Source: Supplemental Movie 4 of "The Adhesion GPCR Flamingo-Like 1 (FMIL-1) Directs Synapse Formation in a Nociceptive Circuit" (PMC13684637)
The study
The authors look for genes that control connections between the PVD nociceptive neuron and its partner interneurons, PVC and AVA, in C. elegans. They test FMIL-1, an adhesion G protein-coupled receptor, using mutants, fluorescent synapse markers and live imaging.

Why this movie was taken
It is the mutant half of a control/mutant time-lapse comparison during larval development. An immobilised fmil-1(ok2115) larva, about 34-36 h post-lay at mounting, expresses GFP::RAB-3 (green), a synaptic vesicle marker driven in PVD by a ser-2 promoter. Companion movies show the control and a PVD membrane marker (myr::mCherry). One panel, green channel only; maximum z projections, spinning disk, 40x objective, one frame every 3 min for 8 h (161 frames); playback 7 fps (21 min per second). No clock or scale bar visible in the frames supplied. The paper notes punctate gut autofluorescence in other green images; it does not identify the very bright object at left. Identification rests on caption and file order; genotype cannot be confirmed from the frames.

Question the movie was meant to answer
In this mutant, when and where is PVD GFP::RAB-3 signal seen, and how does it change over time?

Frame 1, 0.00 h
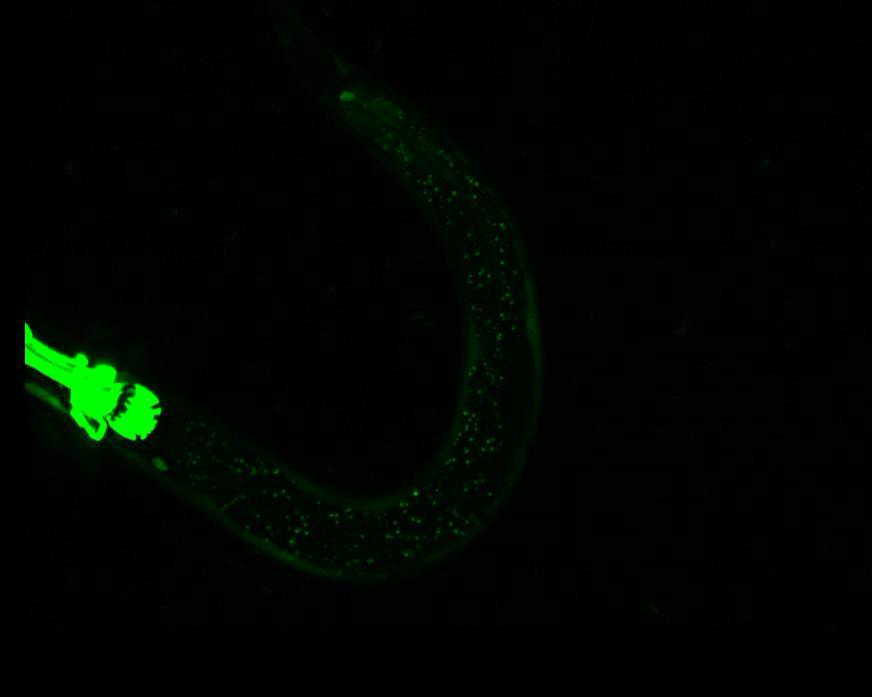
PVD is a pair of nociceptive neurons whose branched dendrites cover the body wall between head and tail. Each posterior-lateral cell body sends one axon down to the ventral nerve cord, where it contacts the interneurons AVA and PVC, which drive escape movements. RAB-3 is a small GTPase on synaptic vesicles, so GFP::RAB-3 gathering along that axon would report vesicles accumulating at presynaptic sites; it does not show the postsynaptic partner or prove a working synapse. The experiment asks how this accumulation proceeds without FMIL-1. From other work, PVD is born in the L2 stage and builds its arbor through L3 and L4, so this larva, probably around the L2/L3 transition, should be near the beginning of that process.

No PVD cell body, axon or row of synaptic puncta can be identified yet. The companion membrane-marker movie, which shows the same larva in the same posture, has no labelled PVD either, so the neuron has probably not yet built up its markers. The scattered dots fill the width of the intestine and also appear in the membrane-marker channel, as autofluorescent gut granules would. The saturated head signal combines a rounded pharyngeal terminal bulb with a lobed cluster just ahead of it and processes running toward the nose, so it probably includes head neurons as well as pharynx. The smooth glow along the body edges, including an elongated swelling on the outer edge, and the small spots behind the bulb and near the tail remain unassigned.

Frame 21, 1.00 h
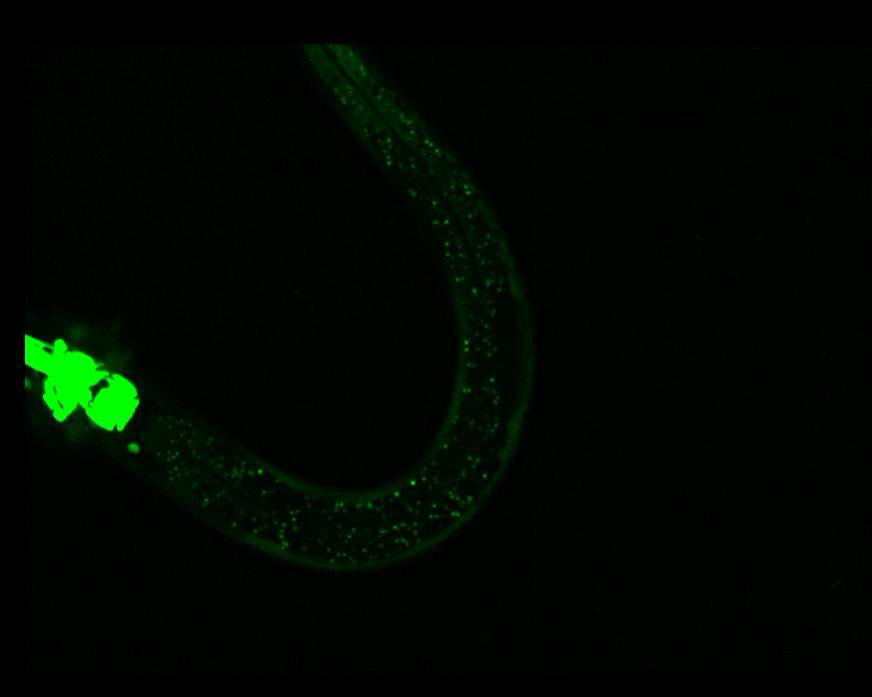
PVD still shows no recognisable vesicle accumulation after an hour: no cell body stands out along the posterior body, and no line of GFP::RAB-3 puncta has formed along either edge where a ventral cord could run. PVD may not yet have built its axon, or its ser-2-driven marker may still be too weak against the gut background. Absence this early cannot be put down to losing FMIL-1 without the control at the same age.

The granules now flank a thin dark midline through the posterior trunk, which is probably the gut lumen. This strengthens their reading as granules inside intestinal cells. They keep much the same density, so the gut shows little change.

The compact spot behind the terminal bulb persists and looks rounder, so it is probably a cell, though not PVD given its anterior position. The larva has slid slightly, carrying the tail spot out of view; its disappearance is not lost expression.

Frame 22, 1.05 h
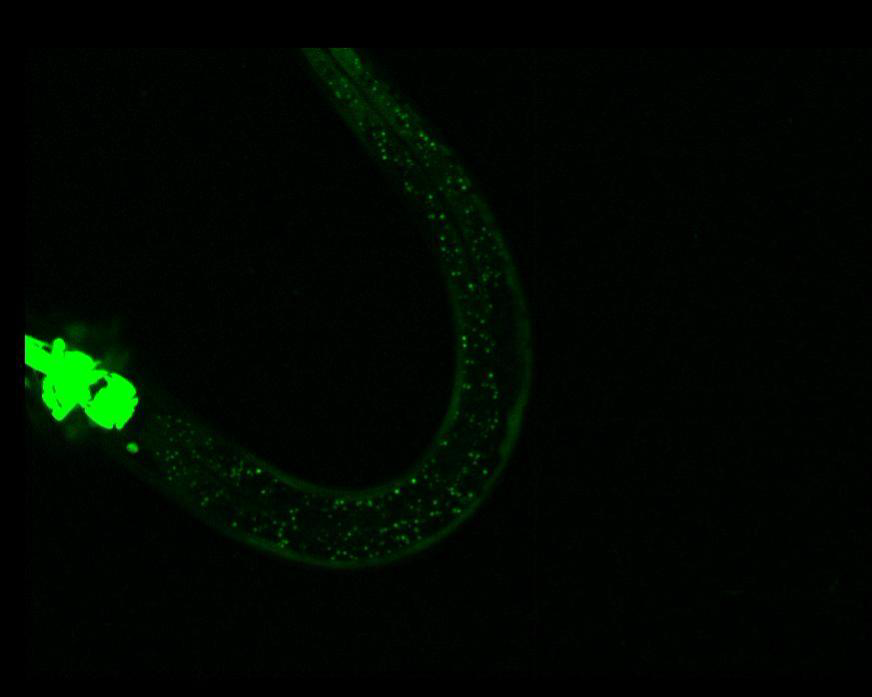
PVD does not visibly change over these three minutes: no cell body, axon or row of GFP::RAB-3 puncta emerges along either body edge. That is expected, because building an axon and stocking its presynaptic sites takes far longer than one frame interval, so this step says nothing about the loss of FMIL-1.

The intestinal granules behind the pharynx keep nearly the same arrangement, including the small cluster near one body edge, so they are probably held in place within the gut cells. This stability alone would not rule out synaptic puncta, which can also stay put. Their spread across the gut's width remains the better evidence for autofluorescence. The posterior granules shift slightly together with the trunk while the pharynx stays in place, which fits a small flex of the body or gut rather than transport of individual granules. The compact spot behind the terminal bulb is unchanged.

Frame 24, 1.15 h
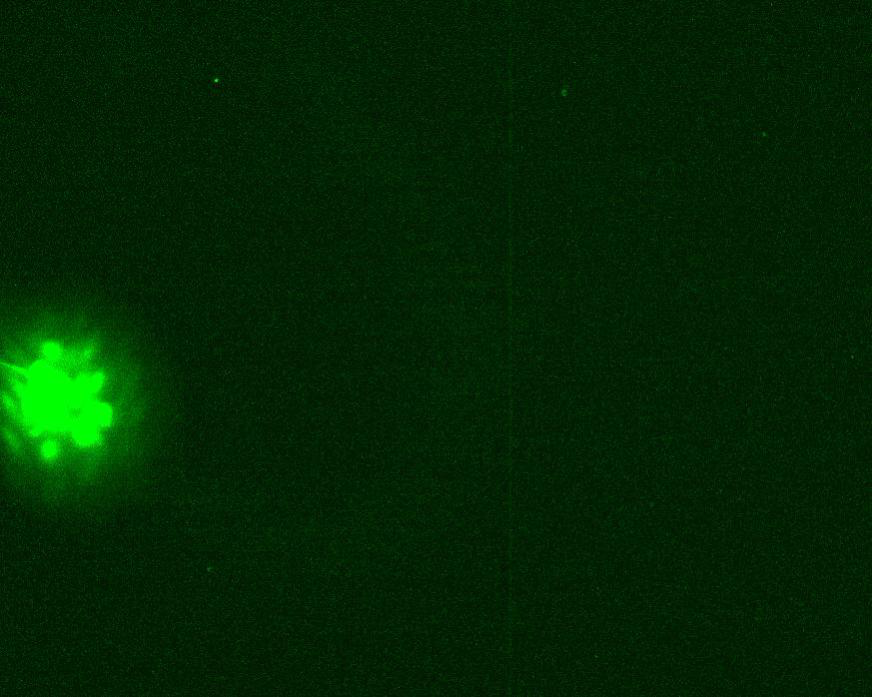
The larva's state cannot be read here, because the trunk has most likely dropped out of the focal range. Within six minutes the intestinal granules, the diffuse glow of the body wall and the outline of the whole trunk all vanish together, while the presumed pharynx stays in roughly the same place but blurs into a lobed mass with a wide halo. Gut granules and body-wall tissue are unrelated sources of signal, and no ordinary physiological process would erase both this quickly. The head staying put also argues against the animal having crawled away.

The pharyngeal signal probably survives defocus only because it is so intense. The rounded lobes around it cannot be matched to cells, so the compact spot behind the terminal bulb is lost track of for now.

PVD therefore cannot be scored at this time point: missing GFP::RAB-3 here is neither evidence of delayed vesicle accumulation nor an effect of losing FMIL-1.

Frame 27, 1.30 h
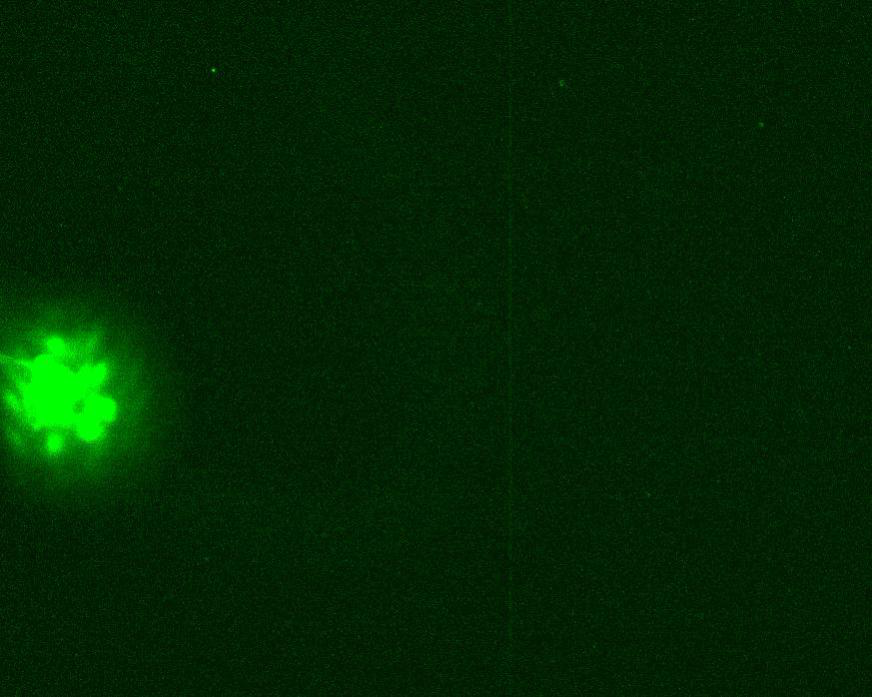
The larva shows no readable physiological change over these nine minutes. The trunk, with its gut granules and body-wall glow, stays lost, so PVD still cannot be scored and no delay in GFP::RAB-3 accumulation can be inferred. The loss has now lasted across several time points, so it was not a single bad exposure. A lasting shift in focus or in the larva's position remains the likeliest cause.

The presumed pharyngeal region keeps the same lobes and the same thin projection toward the edge of the field, with only a slight drift and a small dark gap becoming clearer between lobes. Such a constant arrangement argues against an actively writhing head, although frames three minutes apart cannot show whether the pharynx is pumping. The lobes could be real tissue seen at an unusual depth or simply a defocus pattern, so my earlier pharynx assignment is less secure here. The few faint specks drift together, probably as debris in the mount rather than PVD synapses.

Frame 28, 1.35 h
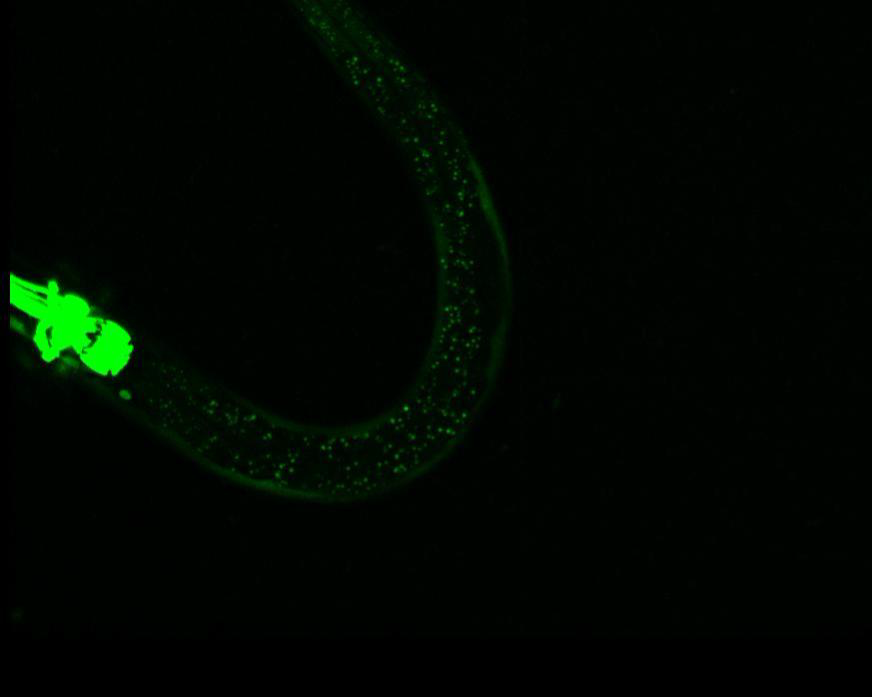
The larva comes back into view intact, so the blank interval was a loss of focus or position and not a biological event. Gut granules, body-wall glow and pharynx all return within one three-minute step, far too fast for new protein or granules to be made. The rounded terminal bulb and the longitudinal strands ahead of it are sharp again. The compact spot behind the bulb also reappears in the same relation to it, consistent with a fixed cell, perhaps a coelomocyte.

PVD is probably switching on its markers now. In the companion membrane-marker movie of this larva, a PVD cell body stands out clearly for the first time in the posterior trunk, inside the recorded field, although it was barely detectable before the blank interval. GFP::RAB-3 does not yet mark it or any row of synaptic puncta: the granules fill the gut's width, while the outer body edge carries only a smooth glow and the elongated swelling, without the beading expected of clustered vesicles. The swelling is not labelled by the membrane marker and was there from the start, so it is not PVD's axon. The region where PVD's synapses should form is in view, so missing puncta here probably mean that few vesicles have gathered yet.

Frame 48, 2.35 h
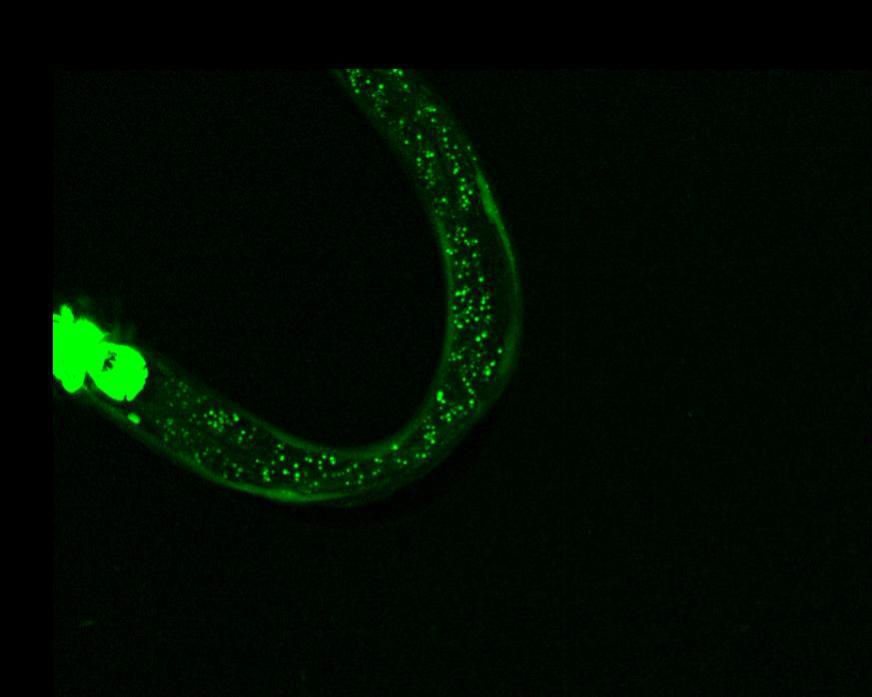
PVD now shows its first probable presynaptic clusters. Two small GFP::RAB-3 dots become detectable around 1.95 to 2.05 h and are clear by 2.35 h on the outer edge of the posterior trunk, just tailward of the elongated swelling. The companion membrane-marker movie of this larva shows PVD's cell body, its commissure reaching that edge by 1.85 h, and an axon running headward along it; the dots lie on this axon near where it enters the cord. The outer edge is therefore ventral, and vesicles are gathering first on the near part of an axon that already extends well beyond them. The control larva already has about eight dots at 2.00 h, but it may be slightly older.

The intestinal granules look brighter, mostly between about 1.75 and 2.0 h. The background rises by nearly the same factor, about 2.3-fold, and the granules' width changes by only about 3%, so display scaling explains most of this and no granule growth is needed.

At mid-body the granules stay away from the ventral side, leaving a dark, lens-shaped space that may be the developing gonad.

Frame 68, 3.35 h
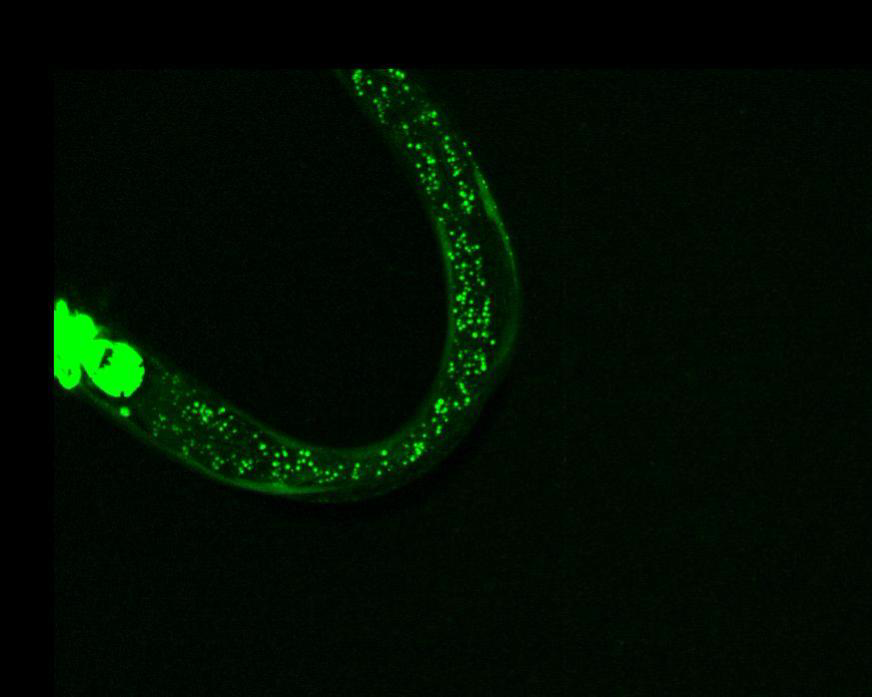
PVD adds presynaptic clusters along its axon over this hour. The two dots tailward of the elongated swelling brighten, and further dots appear along the swelling and headward of it, so that about five or six lie in one row by 3.35 h. The summed punctum signal, judged against the gut granules, nearly doubles. In the companion membrane-marker movie the axon brightens but keeps the length it had at 2.35 h, so vesicles are filling an axon that has already grown out, in an order from its near part toward its tip. Losing FMIL-1 therefore does not prevent GFP::RAB-3 from reaching this axon or forming clusters.

The intestine's granules brighten by about the same factor as the background, roughly 1.4-fold, while their width rises only about 5%. Display scaling probably explains most of this, with a slight focal change. The body-wall glow does not rise with them and along the ventral edge it weakens, which also makes the small dots easier to see; some may have been present earlier but hidden by the glow.

The granule-free space beside the mid-body gut persists without clear growth. The spot behind the terminal bulb becomes smaller and rounder but stays in place, as a fixed cell seen at a slightly different depth would.

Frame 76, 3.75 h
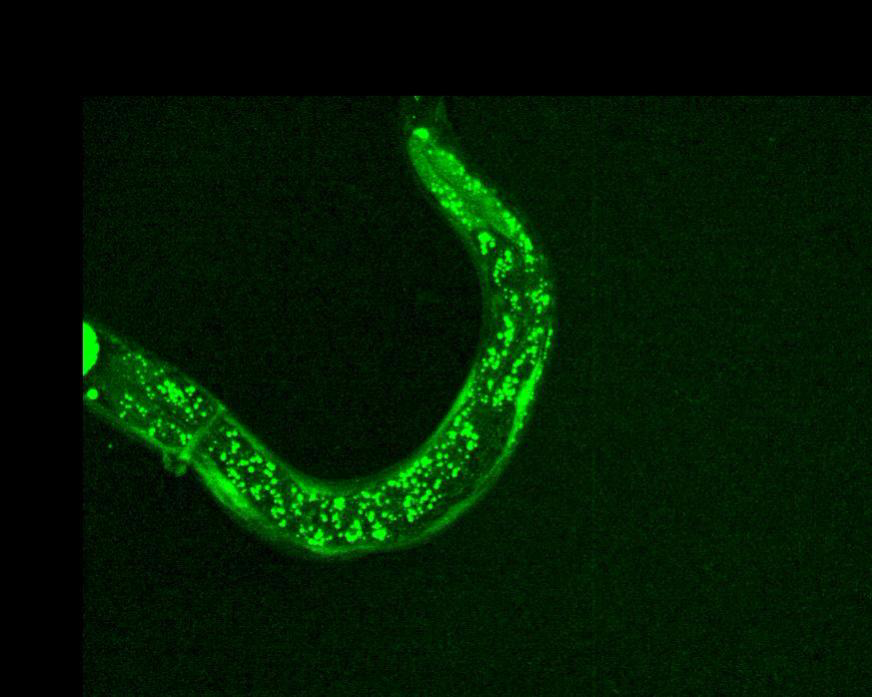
PVD's presynaptic row becomes plain just before the larva moves. Between 3.40 and 3.70 h about six to seven discrete GFP::RAB-3 dots are seen on the ventral edge of the posterior trunk, spread along the axon that the companion membrane-marker movie shows, with the brightest two near where the axon enters the cord.

The larva then abruptly moves headward, and it may be moulting. Within one three-minute step the pharynx slides mostly out of view and the posterior trunk, with a narrow faint tail beyond the gut-filled region, comes in. At the same time a band appears across the anterior trunk, with crumpled material bulging at the body edge. This could be old cuticle bunched into a collar as the larva pulls forward. From other work, an L2/L3 moult is plausible around this age, and feeding stops beforehand. A simple body fold made by movement in the mount could look similar, so ecdysis remains a guess.

The gut granules, body wall and background all brighten together as the intense head leaves the field, so rescaling probably explains much of the rise; it is not PVD switching on. The individual dots merge into the brightened ventral edge at 3.75 h, so their apparent loss in that frame is not loss of vesicles.

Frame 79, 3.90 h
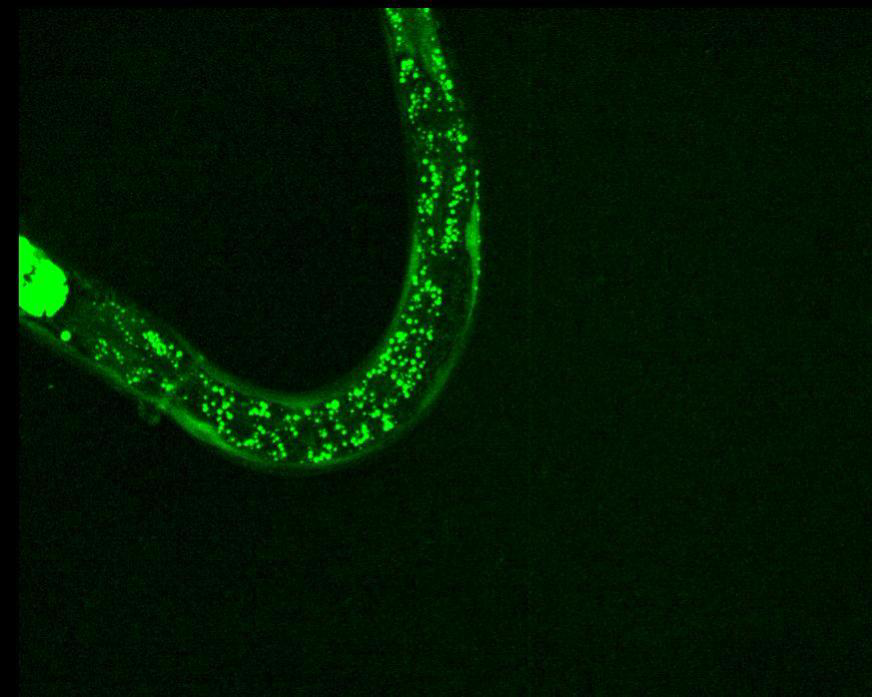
The larva slides back tailward and partly unbends. More of the pharynx returns to view while the tail leaves it, and the posterior trunk straightens step by step. The band across the anterior trunk fades as this happens, and the crumpled bulge dims but keeps nearly the same place relative to the spot behind the terminal bulb. A shed cuticle would more likely be left behind as the animal slides through it, so the moulting guess weakens. A compression fold relaxing fits better, although a change in focus could also hide the band.

PVD's presynaptic row is visible again on the ventral edge of the posterior trunk, with about seven or eight dots beside the elongated swelling, and it travels with that edge. The companion membrane-marker movie shows PVD's cell body, the commissure and an axon running along exactly this line, so the dots are GFP::RAB-3 clusters on PVD's axon and not gut granules. They keep the order they had before the movement, with the brightest pair nearest the cord entry. The clusters were thus carried through the body movement, not newly assembled or dispersed by it.

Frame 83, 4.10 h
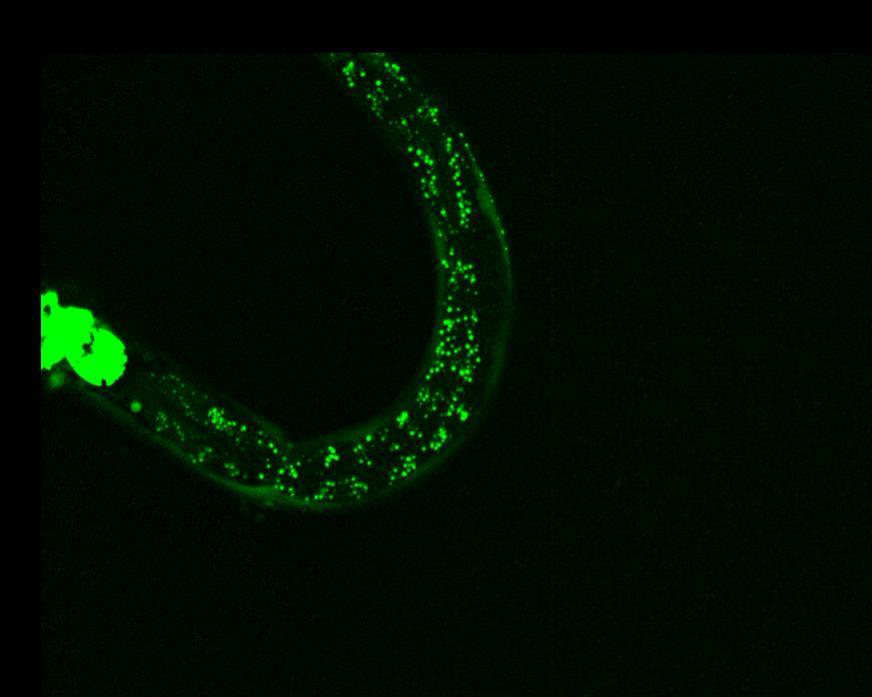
The larva is still moving, so it is alive and incompletely immobilised. At 3.95 h the anterior gut granules smear into short streaks while those farther back stay round, meaning the front of the body shifted during that stack. This is probably a local muscle contraction. The larva then settles with more pharynx in view and less posterior trunk. The inner side of the anterior bend sharpens into a kink that ends farther behind the bright granule cluster, and the crumpled bulge comes to lie about a third farther behind the spot near the terminal bulb. Gut tissue has therefore slipped past the bend and the bulge, either within a loosened cuticle or simply through a constriction in the mount; this does not settle the moulting question.

PVD's presynaptic row persists along the ventral edge, keeping its order beside the elongated swelling as the trunk reorients. It still overlies the axon in the companion membrane-marker movie and contains about six clear dots, so GFP::RAB-3 neither spreads further nor disperses over these twelve minutes. The shared dimming of gut, body wall and background is probably display scaling as the bright head returns, not loss of GFP::RAB-3.

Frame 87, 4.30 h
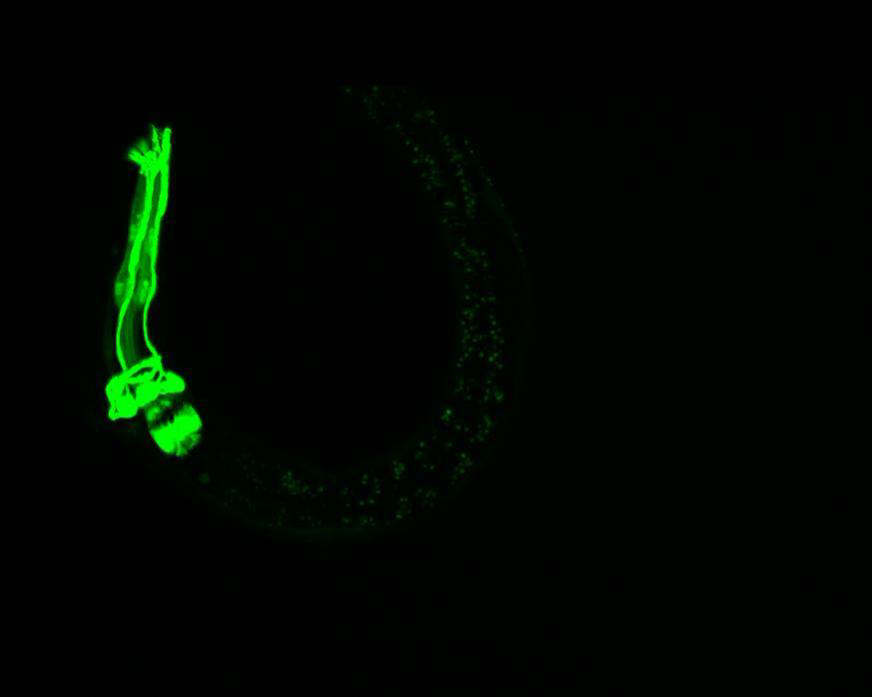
The larva swings its head back into view between 4.25 and 4.30 h, smoothing the sharp anterior kink into one continuous arc. This was probably a contraction of the inner body-wall muscles, and the kink's reversal fits a bend or constriction rather than lasting damage.

The head now shows two long, smooth processes running from the lobed cluster just ahead of the terminal bulb to splayed endings at the nose. They look like sensory dendrites with ciliated tips, and the cluster like cell bodies and nerve-ring axons. The companion membrane marker also fills this cluster and two processes strongly, but the striated bulb only weakly. The bulb therefore probably carries a separate pharyngeal marker, while the neurons share PVD's promoter; ser-2-driven expression in the paired OLL head neurons, known from other work, would fit. The display is saturated here, so vesicle-bound and soluble GFP cannot be told apart.

PVD's row is dim because the whole trunk dims as the display rescales to the bright head, but the same dots remain on the ventral edge in the same order. Nothing suggests loss of GFP::RAB-3.

